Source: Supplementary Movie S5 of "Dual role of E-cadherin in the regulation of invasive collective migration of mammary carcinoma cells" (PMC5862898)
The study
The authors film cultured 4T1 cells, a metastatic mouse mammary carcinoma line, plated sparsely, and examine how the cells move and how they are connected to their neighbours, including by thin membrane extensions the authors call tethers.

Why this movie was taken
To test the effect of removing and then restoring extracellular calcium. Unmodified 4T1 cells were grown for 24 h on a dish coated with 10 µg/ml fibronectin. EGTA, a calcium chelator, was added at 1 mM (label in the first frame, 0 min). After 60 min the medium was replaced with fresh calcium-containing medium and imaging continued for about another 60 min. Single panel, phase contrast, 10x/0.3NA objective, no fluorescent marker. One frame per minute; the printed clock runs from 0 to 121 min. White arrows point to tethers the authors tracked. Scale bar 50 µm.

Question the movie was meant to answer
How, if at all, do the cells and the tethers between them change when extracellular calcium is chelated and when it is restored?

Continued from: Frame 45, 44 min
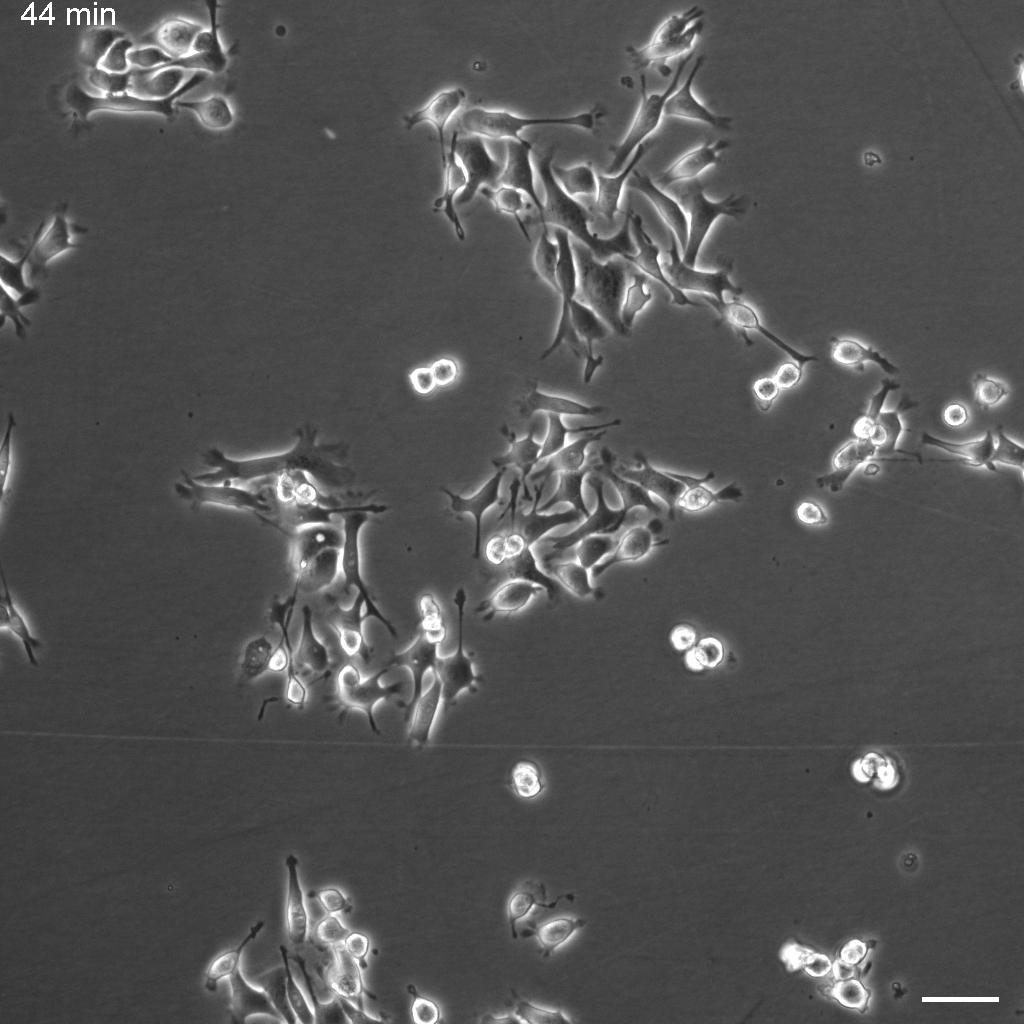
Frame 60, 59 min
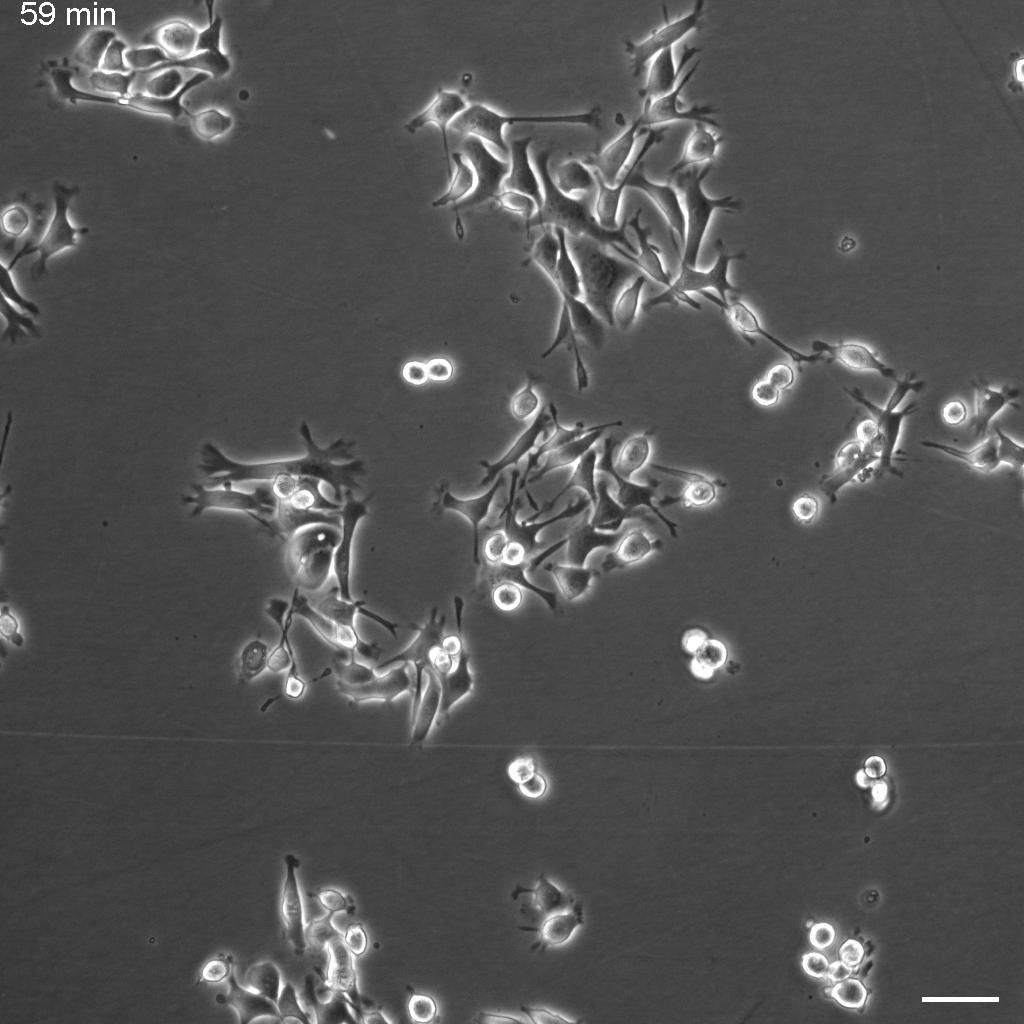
After almost an hour in low calcium, the carcinoma cells still contract unevenly, and their actin and integrins still rebuild spread shapes. The spindle at the top of the central island barely changes until 52 min, then snaps into a rounded cell by about 54 min, probably as its last far grip fails under myosin tension. A cell on the island's right also rounds up, leaving a straight strand to its neighbour, so retraction can still create a tether. The lower-edge cell that had regained tips is a sphere by 52 min, so its recovery did not last.

Elsewhere a curled cell in the left-hand island flattens, and the right-hand chain's end cell extends back to the waiting process. Protrusion can thus restore close approach without calcium, though not necessarily cadherin adhesion.

The former solitary spindle is now two spheres, one blebbing briefly at about 54–57 min, as expected for the two bodies seen earlier once both have lost their grip; a new division is not needed to explain them. These states are the baseline for calcium restoration.

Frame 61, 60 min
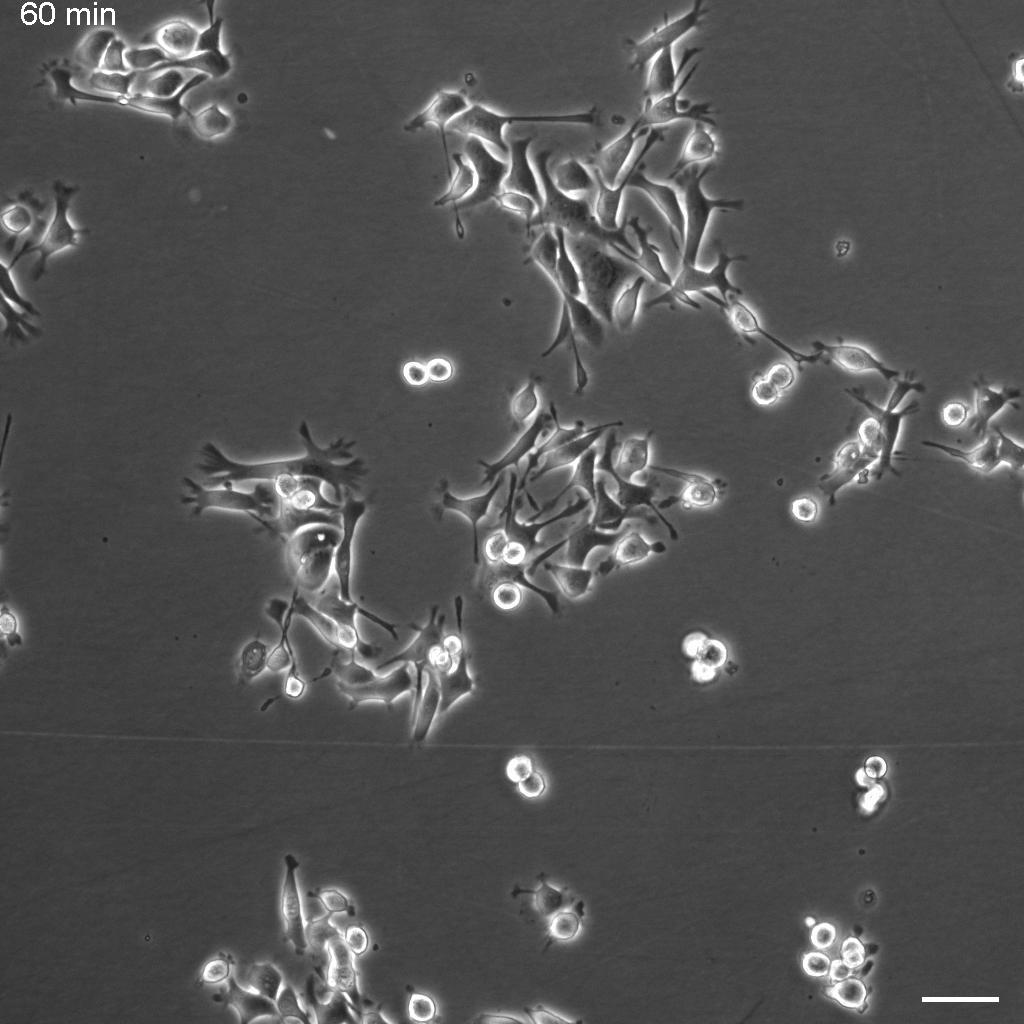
At the end of the chelation hour the carcinoma cells still behave as a low-calcium population, with no sign yet of re-adhesion. The loosely held clumps of spheres keep their places and partners, so fresh medium has either not arrived or not yet disturbed them. Any calcium effect should be judged from here.

Contraction continues locally. In the small pair near the bottom of the field, the lower cell draws in from an oval to a nearly round body within a minute, while its upper neighbour narrows and keeps dark, gripping tips. At the lower right edge of the central island, a cell body also pulls inward and leaves its tip behind as a more distinct dark knob. Both fit myosin shortening the body while the matrix grips at the tips hold.

The strand beside the island's right-hand cell and the right-hand chain's link persist, so surviving tethers do not need normal extracellular calcium over this period, probably because of substrate anchorage or continuous membrane.

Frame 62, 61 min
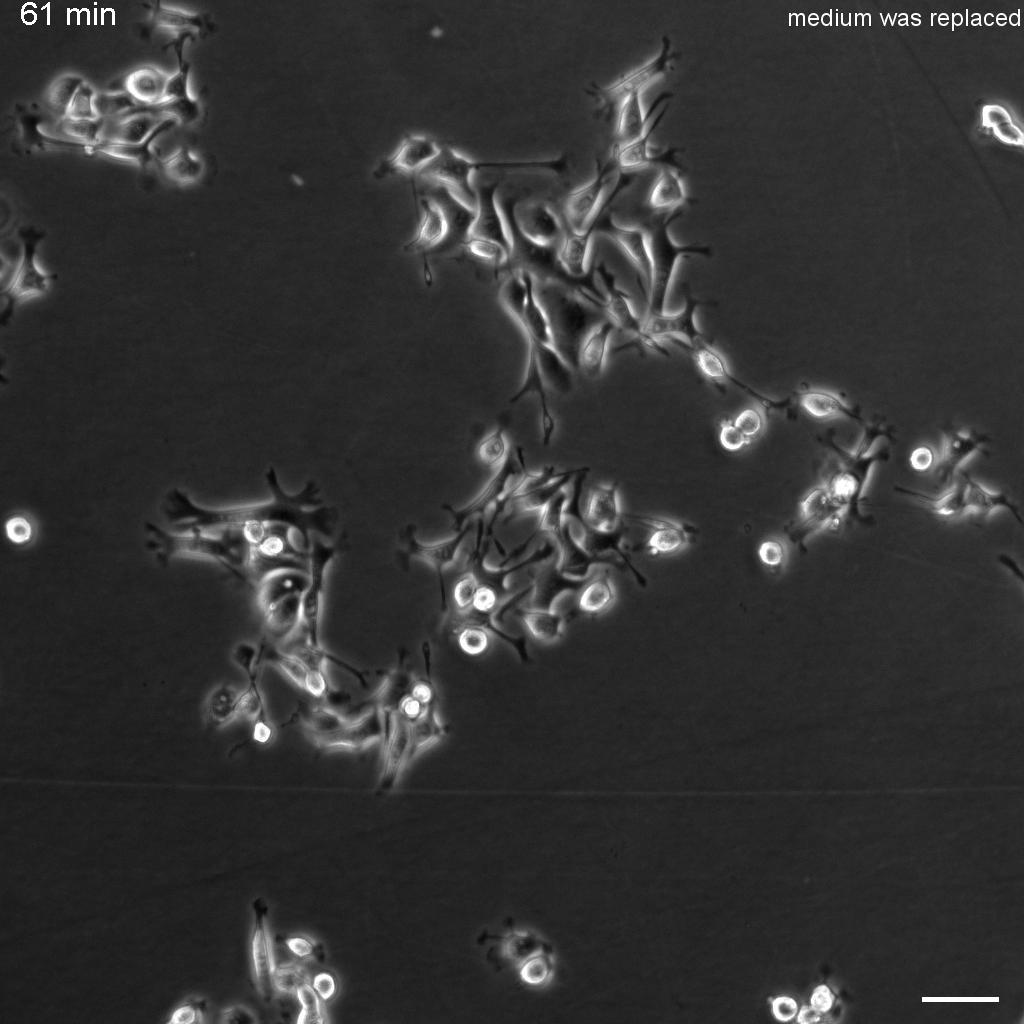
The fluid exchange has acted as a detachment test, removing cells with almost no grip on fibronectin before restored calcium has had time to rebuild junctions. The isolated pair of spheres between the left-hand and upper islands is gone, as are the compact clump beyond the central island and two groups of spheres below it. Cells in these groups had held on to each other but not to the matrix, which supports the earlier inference of weak anchorage. A single sphere newly present at the left edge is probably a dislodged cell that resettled.

Spread cells keep their positions relative to one another. The right-hand chain's link and the strand beside the central island's right-hand cell survive the flow, so these tethers are mechanically secure, probably through matrix anchorage. Some round cells also stay, so rounding alone does not mean detachment.

At the central island's lower right edge, the contracting cell becomes a bright oval, from continued contraction or fluid force. Clefts remain open, with no clear re-adhesion yet; the shifted field and altered focus limit finer comparison.

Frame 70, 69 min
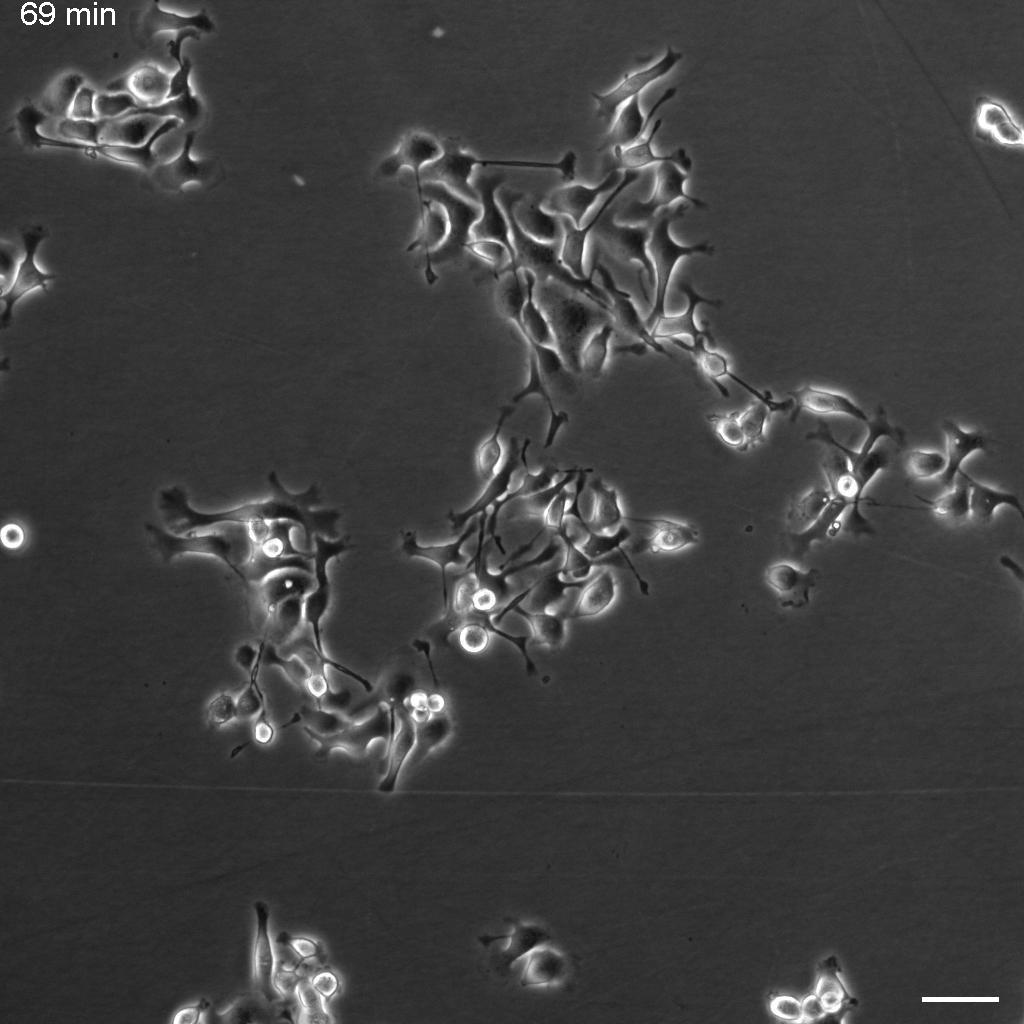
Restored calcium is followed within minutes by renewed spreading, so the rounded cells that survived the exchange had kept working actin and integrins. The paired spheres below the right-hand chain put out small protrusions by about 64–65 min and then a spreading skirt, although post-mitotic spreading could contribute if they are daughters. A round cell beside the far-right group flattens toward its neighbours by about 65 min. The lone sphere below the chain's end already extends a thin, pale lamella at 64 min; its body stays round until about 66 min, then flattens behind ruffles by 68 min. The lamella thus leads and body flattening follows. Such speed suggests renewed actin assembly rather than synthesis of new adhesion proteins; fresh serum factors, if present, could also drive it.

Cell–cell repair lags. Bodies in the upper island broaden and some clefts narrow, but many gaps remain, and sharper focus makes contacts hard to judge. The right-hand chain's link and the upper island's long straight process persist. Several spheres in the left-hand and central islands stay round, so recovery is uneven.

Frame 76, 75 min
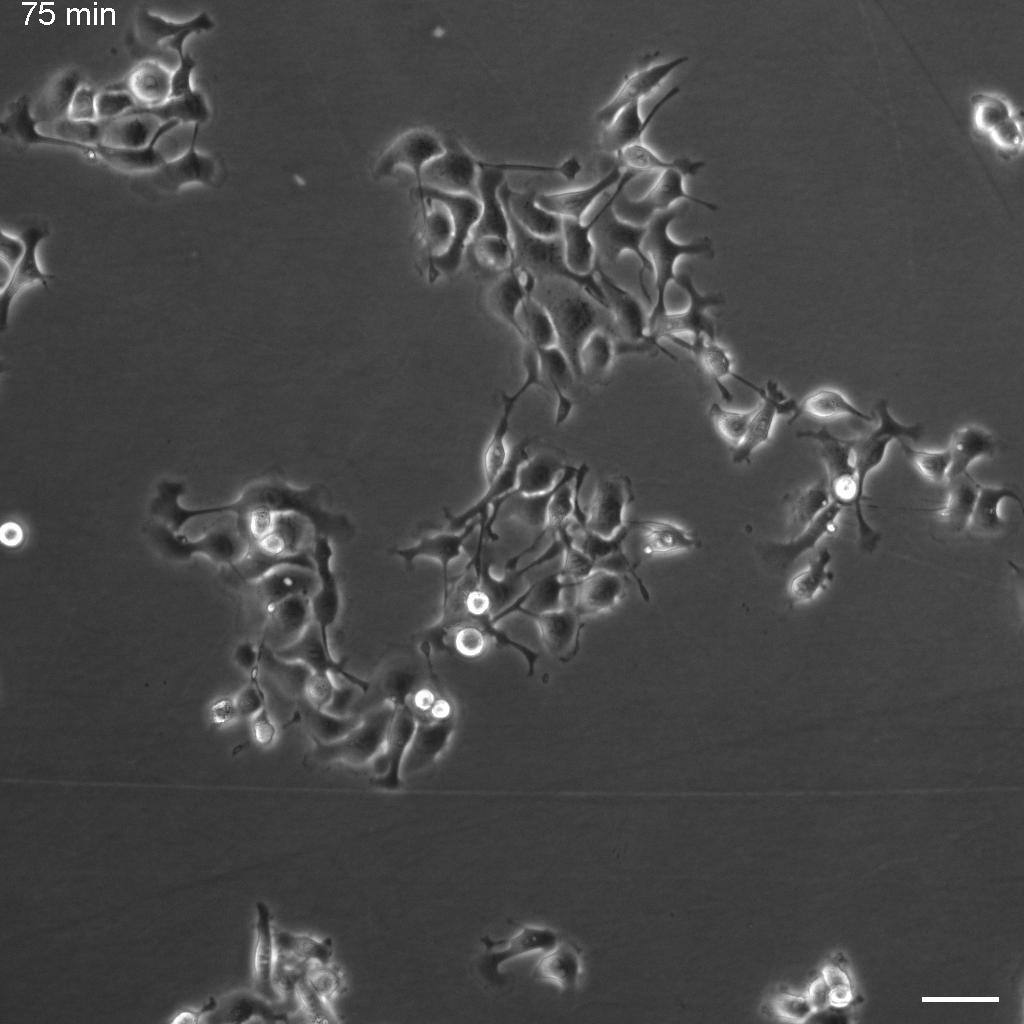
Restored calcium is now letting the carcinoma cells switch from pulling inward to spreading broadly, and their edges are beginning to meet again. At the upper-left of the large upper island, a compact cell opens a fan-like lamella, as Rac- and Arp2/3-driven actin assembly would produce. Interior cells there flatten into fuller shapes and narrow many clefts. A cell atop the central island fills a former gap by about 72 min. Reclosure fits cadherins regaining calcium, but phase contrast cannot distinguish true junctions from close apposition.

The former paired spheres become polarised, one reaching the tip of the right-hand chain's link by 75 min. The lone ruffled cell lengthens toward the group above, and the spindle between the upper and central islands thins along its connecting process.

At the top of the left-hand island, a long cell thins in its middle from about 72 min, leaving a narrowing strand between its nucleated body and a fan-shaped end gripping the dish. A tether can thus be drawn from what looks like one cell. The lower strand of the left star-shaped cell is still present beneath it.

Two central-island spheres stay round, and one lower-left cell contracts, so recovery remains uneven.

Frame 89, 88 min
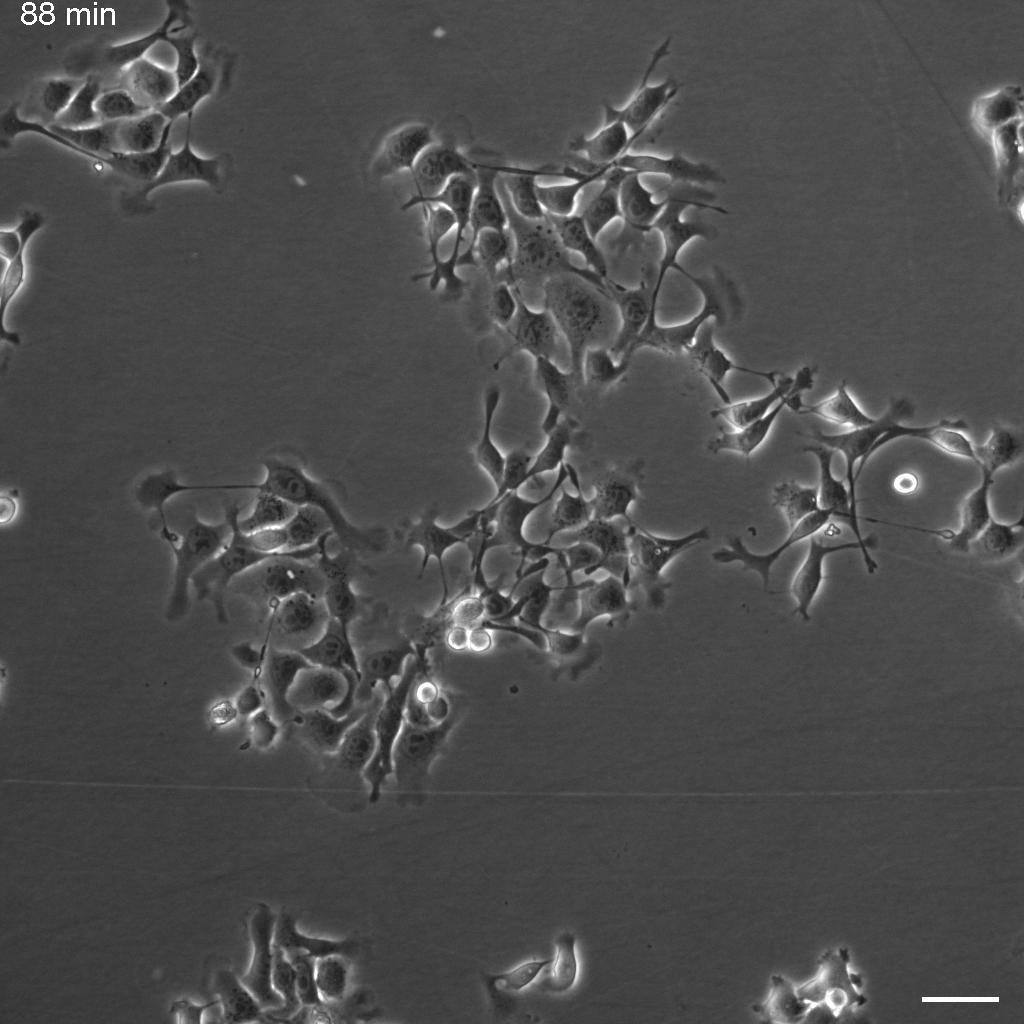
With calcium back for almost half an hour, the carcinoma cells are re-forming contacts by crawling into one another as well as by keeping old tethers. Between the upper and central islands, that upper island's lowest cell reaches down and meets a central cell by about 84–86 min; only then, at 87–88 min, does the spindle cell's long, thinning process let go of the upper island, leaving a knob that recoils. The new bridge thus forms before the old one fails. Neighbours also spread up against the upper island's long process, burying its formerly free tip by about 79 min.

Spread cells abut more broadly, as cadherin re-engagement would allow, but large openings remain and one widens where an upper-island cell drives a lamella outward. In the right-hand group, a cell advances branched, fan-like tips beneath the long straight strand to the far-right cluster. That strand was already there in low calcium, so it is a survivor rather than a new link. At the left-hand island, the strand newly drawn from the upper cell thins and lengthens as its fan-shaped end moves outward.

A central-island sphere becomes two by about 82 min, probably dividing, so its roundness was not failed recovery.

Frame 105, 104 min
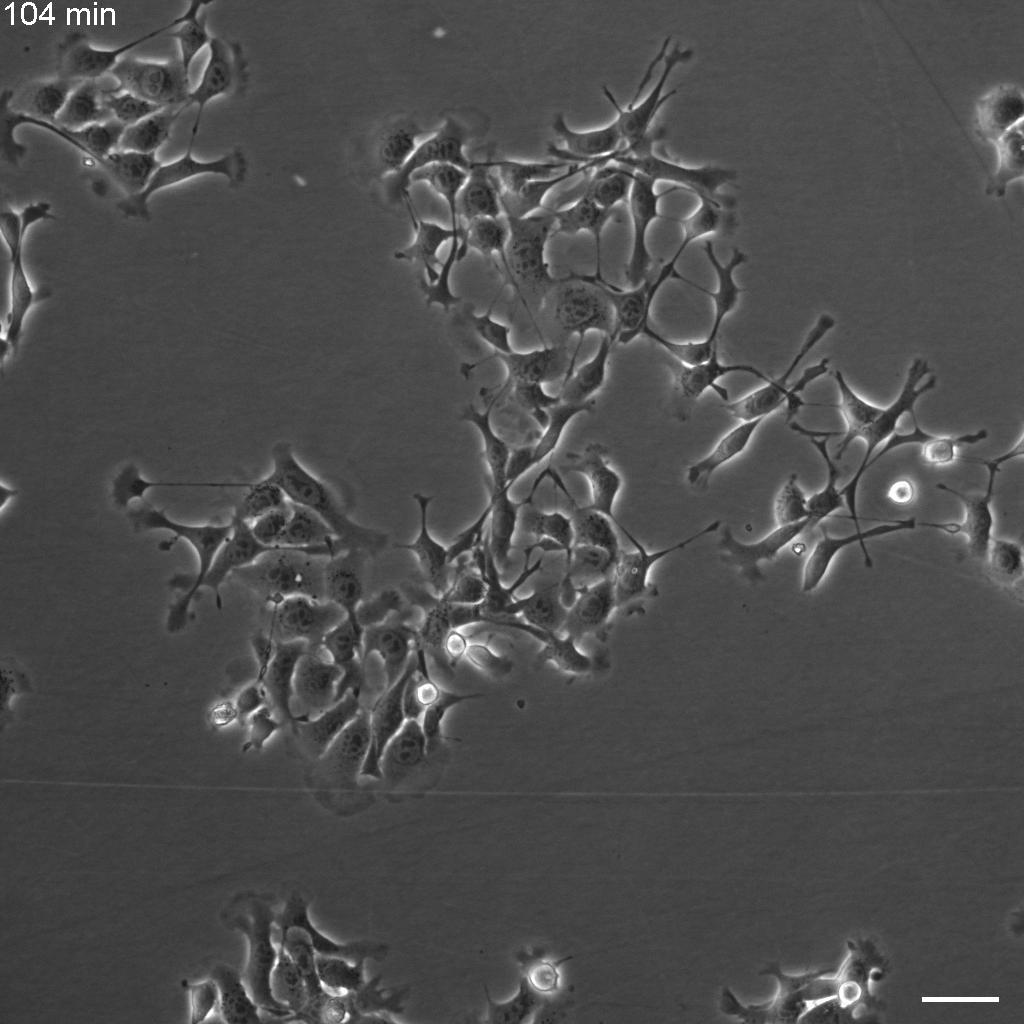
With calcium back for more than 40 minutes, the carcinoma cells have resumed migrating as a loosely connected network, and their separation now makes tethers. In the upper island, interior cells thin and part from about 93–96 min, enlarging the openings and leaving fine strands between them; the crescent-shaped cell on its right rim narrows into an arm-bearing cell still linked by a thread. Re-engaged cadherins probably hold local contact points while myosin draws in the rest, although membrane continuity is possible.

At the left-hand island, the fan-shaped end moves outward and its strand lengthens from roughly 45 µm at 85 min to 70 µm without breaking. No nucleus is evident in the fan, whereas one is clear in the body at the other end, so this is probably one cell's stretched process rather than a junction between two cells. Two cells in the right-hand chain stretch in opposite directions, while cells between the upper and central islands strengthen the bridge.

Of the two daughter-like central-island spheres, one is now flattening and the other remains round, so spreading after division is staggered. A cell in the bottom pair rounds up by 93 min, perhaps for mitosis.

